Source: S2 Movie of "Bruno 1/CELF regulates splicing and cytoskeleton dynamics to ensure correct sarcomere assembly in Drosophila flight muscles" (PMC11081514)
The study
The authors work on Bruno 1 (Bru1), an RNA-binding protein of the CELF family, in the developing indirect flight muscles of Drosophila melanogaster. They compare normal animals with bru1M3, a CRISPR-made truncation allele predicted to be null, and ask what Bru1 does as these muscles form and mature.

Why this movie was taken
It is part of live imaging of dorsal-longitudinal flight muscle fibres in intact muscle at set pupal stages; this one is at 72 h after puparium formation. Left panel: control (labelled Talin-YPet). Right panel: bru1M3 mutant (labelled bru1M3, Talin-YPet). Talin-YPet, shown in grey, is an endogenous tag that strongly marks tendon attachment sites at the muscle tips. Confocal, 40x water objective; the methods give 0.65 s per frame and 10 min recordings, of which this file appears to be a short excerpt. The printed timer runs from 00:00 to 00:22, read as min:s, which fits 36 frames. Scale bar 50 µm.

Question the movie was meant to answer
Do the muscle fibres move on their own at this stage, and does their behaviour differ between control and mutant?

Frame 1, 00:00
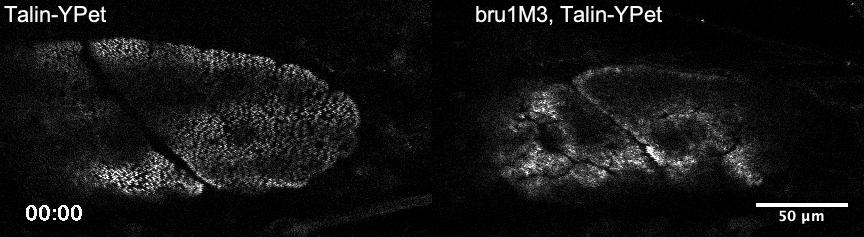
Dorsal-longitudinal flight muscle fibres are giant multinucleate cells whose myofibrils run the length of the fibre and end at tendon cells. There, integrins in the muscle membrane bind the extracellular matrix, and Talin couples them to the actin of the terminal sarcomeres, so Talin-YPet marks where force passes to the tendon. In earlier studies, normal flight muscle fibres twitched spontaneously around 48 h APF and fell quiet by about 72 h APF as sarcomeres matured; adult fibres become stretch-activated. Bru1 directs flight-muscle-specific splicing of many sarcomere transcripts, so its loss could alter contractility. The movie asks whether fibres are still moving on their own.

In the control, Talin is packed into fine, regularly spaced puncta across broad fibre tips, probably the ends of individual myofibrils seen nearly end-on. A narrow cleft separates neighbouring fibres. In bru1M3, Talin sits in irregular patches around Talin-poor areas, with ragged clefts and less resolvable puncta, which suggests disordered or unevenly loaded attachments. Part of this could come from the optical section crossing tips that do not lie flat, so the dark areas do not prove detachment. Talin still gathers at the mutant tips, so attachment sites did form. A single frame cannot show whether either muscle is contracting.

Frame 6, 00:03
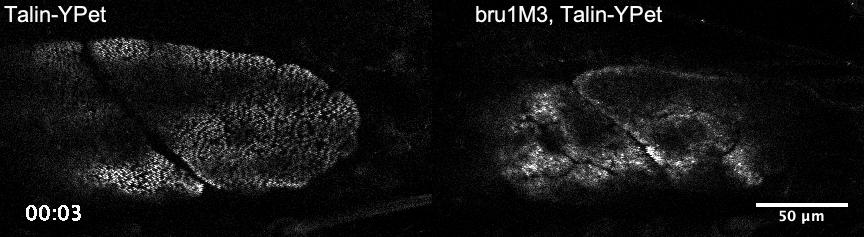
Neither muscle twitches in these first three seconds. A contracting fibre would pull its tip along the fibre axis, and the Talin-marked attachments would jump or leave the optical plane together and then return. In the control, the fibre outline, the cleft and the Talin puncta hold their places, apart from frame-to-frame flicker in punctum brightness. In bru1M3, the bright patches, ragged clefts and thin Talin-lined fibre edge also stay put for the first two seconds. By about 3 s the lobed tip may have just begun to move, by roughly half a micrometre and less at its outer edge.

The control's stillness fits the known quieting of flight muscle by this age, but the mutant's near-stillness cannot yet be interpreted. Rare contractions could easily miss so short a window.

The persistence of the mutant pattern does add something: the Talin-poor areas are not a passing distortion during a brief twitch. They more likely reflect lasting tip architecture, or tips that lie unevenly in the section. Stillness does not mean zero tension, since attachments can carry steady load without moving.

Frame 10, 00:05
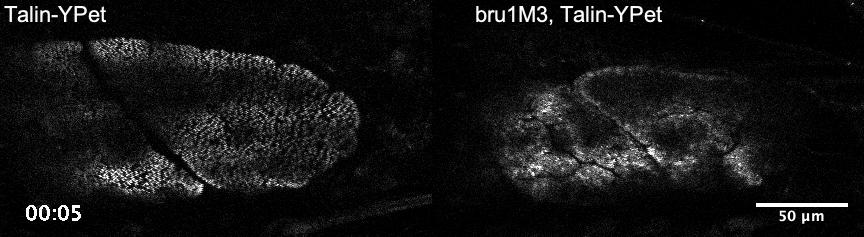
The lobed bru1M3 fibre tip is pulled sideways as a whole toward the neighbouring fibre, while the control stays still. Its Talin-marked lobes and even its outer edge travel together by about 2–3 µm in these two and a half seconds, fastest at 4–5 s when they reach 1–1.5 µm per second. The smaller Talin-poor area inside the tip narrows as its borders move. The neighbouring fibre's edge has followed by only about 1 µm, its far end by a few tenths, and small marks in the background stay fixed. So the tissue is deforming locally, and drift of the whole pupa or stage is unlikely.

This is the kind of displacement a contraction should give, roughly along the long axis of the tip, and the lobes have not come back. It is slow, however: in the same study's 48 h recordings, twitching tips jump 5 µm or more within one frame. A slow contraction of the mutant fibre is the most likely cause, but a pull from another fibre or adjoining tissue would look similar. Talin signal also changes along the clefts, so the tip probably tilts or changes depth a little as it moves.

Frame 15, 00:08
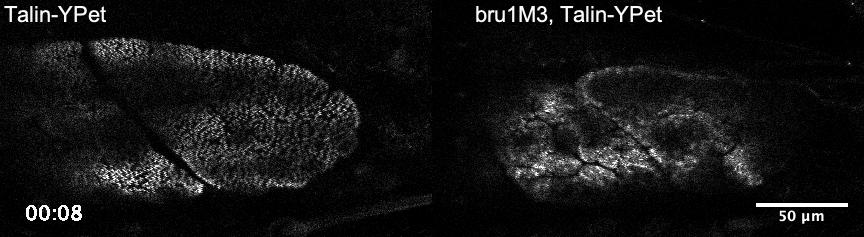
The bru1M3 fibre tip keeps moving the same way, but it is slowing. Its lobes advance about another 2 µm, to roughly 5 µm from their starting places, while their speed falls from about 0.7 to 0.4 µm per second. Nothing recoils. The outer lobes have now travelled farther than the cleft junction deeper in the tip, so the tip is being compressed toward its neighbour. The Talin-poor area between them shrinks as Talin-bearing lobes move into it.

The neighbouring fibre's bend is carried along late and less, by about 2 µm in total, and the bright attachment on its lower edge only now starts to shift. That spread from the lobed tip outward suggests that the movement begins in or near that tip and drags or pushes its neighbour passively.

A fast pull followed by slowing fits a contraction that is being held, or viscoelastic tissue yielding to a sustained pull. A twitch would by now have begun to release. The control puncta and cleft hold their places, so those fibres remain quiet.

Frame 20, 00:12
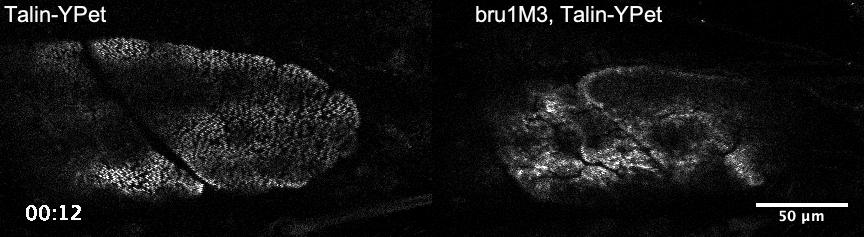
The bru1M3 fibre tip goes on moving in the same direction, smoothly and more slowly, with no step and no recoil. Its lobes advance about 1 µm in these three seconds, at roughly 0.3 µm per second, to about 6 µm from where they started. The neighbouring fibre is still being carried after them: its bend moves about another micrometre, and the attachment on its lower edge shifts by a similar amount while its Talin signal dims, probably because that edge is leaving the optical plane.

The tissue next to the lobed tip is therefore still yielding several seconds after the fastest movement. A contraction held in the mutant fibre would keep pulling like this, and so would slow viscoelastic creep after a brief pull. Either way the fibre has not relaxed. The movement could still be imposed from outside the section, since no sarcomere shortening is visible.

In the control, Talin puncta and the cleft hold their places, with only brightness flicker, so its attachments show no sign of a twitch.

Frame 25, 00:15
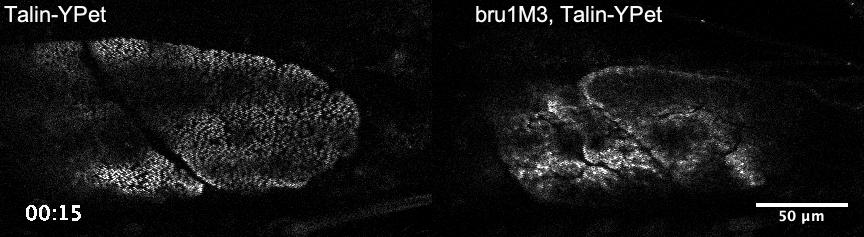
The bru1M3 fibre tip is still creeping the same way, without a jump or a return. The lobes add about another micrometre, at around 0.3 µm per second, and now lie about 7 µm from their starting places. The Talin-poor area inside the lobed tip opens gradually as its borders move apart, and the edge of the bright lobe beside it is now sharply lined with Talin. The neighbouring fibre's bend moves only about half a micrometre more.

The opening of this area while the whole tip advances shows that the lobes do not move as one rigid block. Its deeper parts have slowed more than its outer parts, so the attachment surface is probably being folded or tilted as it is drawn in, which also brings a different depth into focus.

One continuous displacement, now lasting about ten seconds, fits a sustained contraction or slow yielding to one, and fits a train of separate twitches poorly. The control attachments keep their puncta and cleft in place, so those fibres still show no twitch.

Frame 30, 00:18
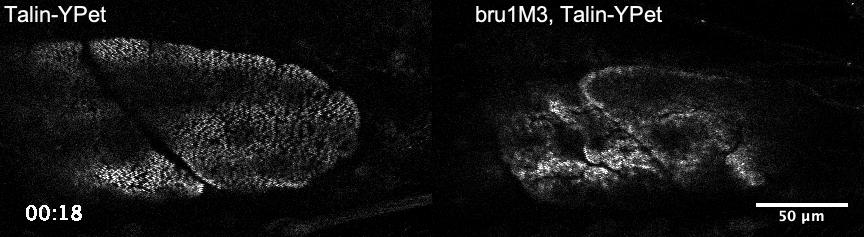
The bru1M3 fibre tip is coming to rest in its displaced position. The lobes add less than 1 µm in these three seconds, and by 18 s they lie about 8 µm from their starting places. The neighbouring fibre has stopped: its bend and edge hold at about 3–4 µm and its far end at about 1 µm, so movement still falls off with distance from the lobed tip. The Talin-poor area inside that tip widens a little more.

A twitching fibre would normally relax and return its tip. Here no relaxation has followed some 13 s after the fastest movement, so if the mutant fibre contracted, it has stayed short. Loss of Bru1 could produce that by mis-splicing proteins that switch the sarcomere off, but this is a guess. Tissue that has been pulled to a new position and stays there would look the same.

The control's outline and cleft hold their places. Its central puncta vary in sharpness, but without a coordinated jump of the attachments, so those fibres still appear quiet.

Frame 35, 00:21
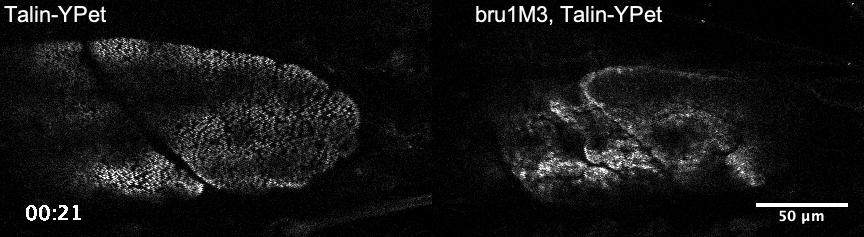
The bru1M3 fibre tip now holds almost still, at the position it reached after its long displacement. The lobes move by only a few tenths of a micrometre in these three seconds, and the neighbouring fibre's bend does not move measurably. The Talin-poor area inside the lobed tip stays open, and the clefts keep their pattern.

The tip has therefore neither relaxed back nor been pulled again. Holding at 7–9 µm of displacement fits a fibre that remains contracted, or tissue that has settled into a new equilibrium after the pull; Talin at the attachments cannot tell these apart. The absence of any return also argues against a rhythmic source such as a pulsing neighbouring tissue, which should have moved the tip back at least once.

The control attachments stay in register across the cleft; their puncta only flicker, with no coordinated pull.

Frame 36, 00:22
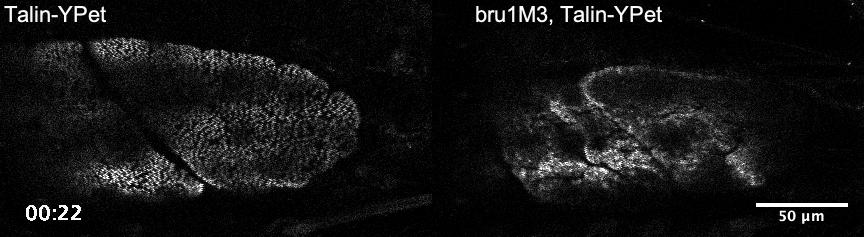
Neither muscle moves in the last second. In the control, Talin puncta keep their positions on both sides of the cleft and only vary in brightness, so the myofibril ends are not being pulled together. In bru1M3, the lobes and the bend of the neighbouring fibre hold their displaced places and the Talin-poor area stays open.

Over the whole 22 s, the control attachments stay within about half a micrometre of where they began, which fits the known end of spontaneous contraction by 72 h APF [PMC6005683]. The mutant makes one long movement: it starts near 3 s, is fastest at 4–5 s, slows steadily and leaves the lobed tip about 7–9 µm away without a return. This is not the pull and release of a normal twitch. A slow contraction that fails to relax is the likeliest reading, and loss of Bru1 could cause it through mis-spliced sarcomere proteins, but that is a guess; a pull from tissue outside the section would look similar here. So short an excerpt cannot exclude rare twitches in either genotype. The attachments also differ throughout: regular Talin puncta in the control, uneven and patchy Talin in the mutant.

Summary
Flight muscle fibres pass force from their myofibrils through integrin and Talin to tendon cells, so contraction should displace Talin-marked tips. In the control, regular Talin puncta, probably individual myofibril ends, and the cleft between fibres hold their places from 00:00 to 00:22, within about half a micrometre.

In bru1M3, Talin marks patchy tips crossed by ragged clefts. The lobed tip is nearly still until about 00:03, then moves toward the neighbouring fibre, fastest (1–1.5 µm per second) at 00:04–00:05. It has gone about 3 µm by 00:05, 5 µm by 00:08 and 7 µm by 00:15, and comes to rest 7–9 µm away by about 00:20. The movement is one smooth, decelerating displacement with no return. The neighbouring fibre's edge follows later and less, by 3–4 µm, and its far end by about 1 µm. Talin patterns also change within the moving lobes, so the tip probably folds, tilts or changes depth as well.

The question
The movie answers this partly. Control fibres show no spontaneous contraction in these 22 s, as expected: normal fibres twitch most at 48 h APF and show no detectable contractions at 72 h APF [PMC6005683]. The genotypes behave differently, because the bru1M3 tip makes a large movement, clearest when 00:03, 00:05 and 00:22 are compared.

A slow contraction of the mutant fibre is the likeliest cause. The background stays fixed and the displacement is largest in one tip and fades with distance, which speaks against drift. It is not a normal twitch: in the same study's 48 h movie, tips jump 5 µm or more in one frame, and the control tips then largely return within a few seconds. The single bru1M3 example there jumps fast but returns slowly and incompletely, so poor relaxation may be shared, though the slow onset at 72 h is not. Flight muscle without Salm, which induces Bru1 [PMC8534295], also keeps contracting at 72 h APF [PMC6005683]. A pull from tissue outside the section is not excluded, and one 22 s excerpt per genotype gives no contraction frequency.

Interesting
1. The mutant movement starts fast, slows for about 15 s and is held, with the neighbouring fibre following late. This suggests a contraction that does not relax, transmitted passively to its neighbour. I am confident of the movement, moderately of its cause, since Talin reports position and not sarcomere length. Fast volumetric imaging with calcium, sarcomere and tendon markers, with and without silenced motor neurons, would test it.

2. Clefts divide the mutant tip into lobes. They could be splits in one fibre, folded attachment membrane or borders between fibres. Confidence is low from one section. Membrane and tendon labels, three-dimensional reconstruction and electron microscopy would distinguish these.

3. Mutant Talin lacks the control's regular puncta, suggesting misaligned myofibril ends or uneven load. The patchiness is clear, its meaning uncertain: control tips also have Talin-poor areas, and focus differs. Co-imaging actin with a Talin tension sensor, at matched depth and earlier stages, could separate faulty assembly from later damage.

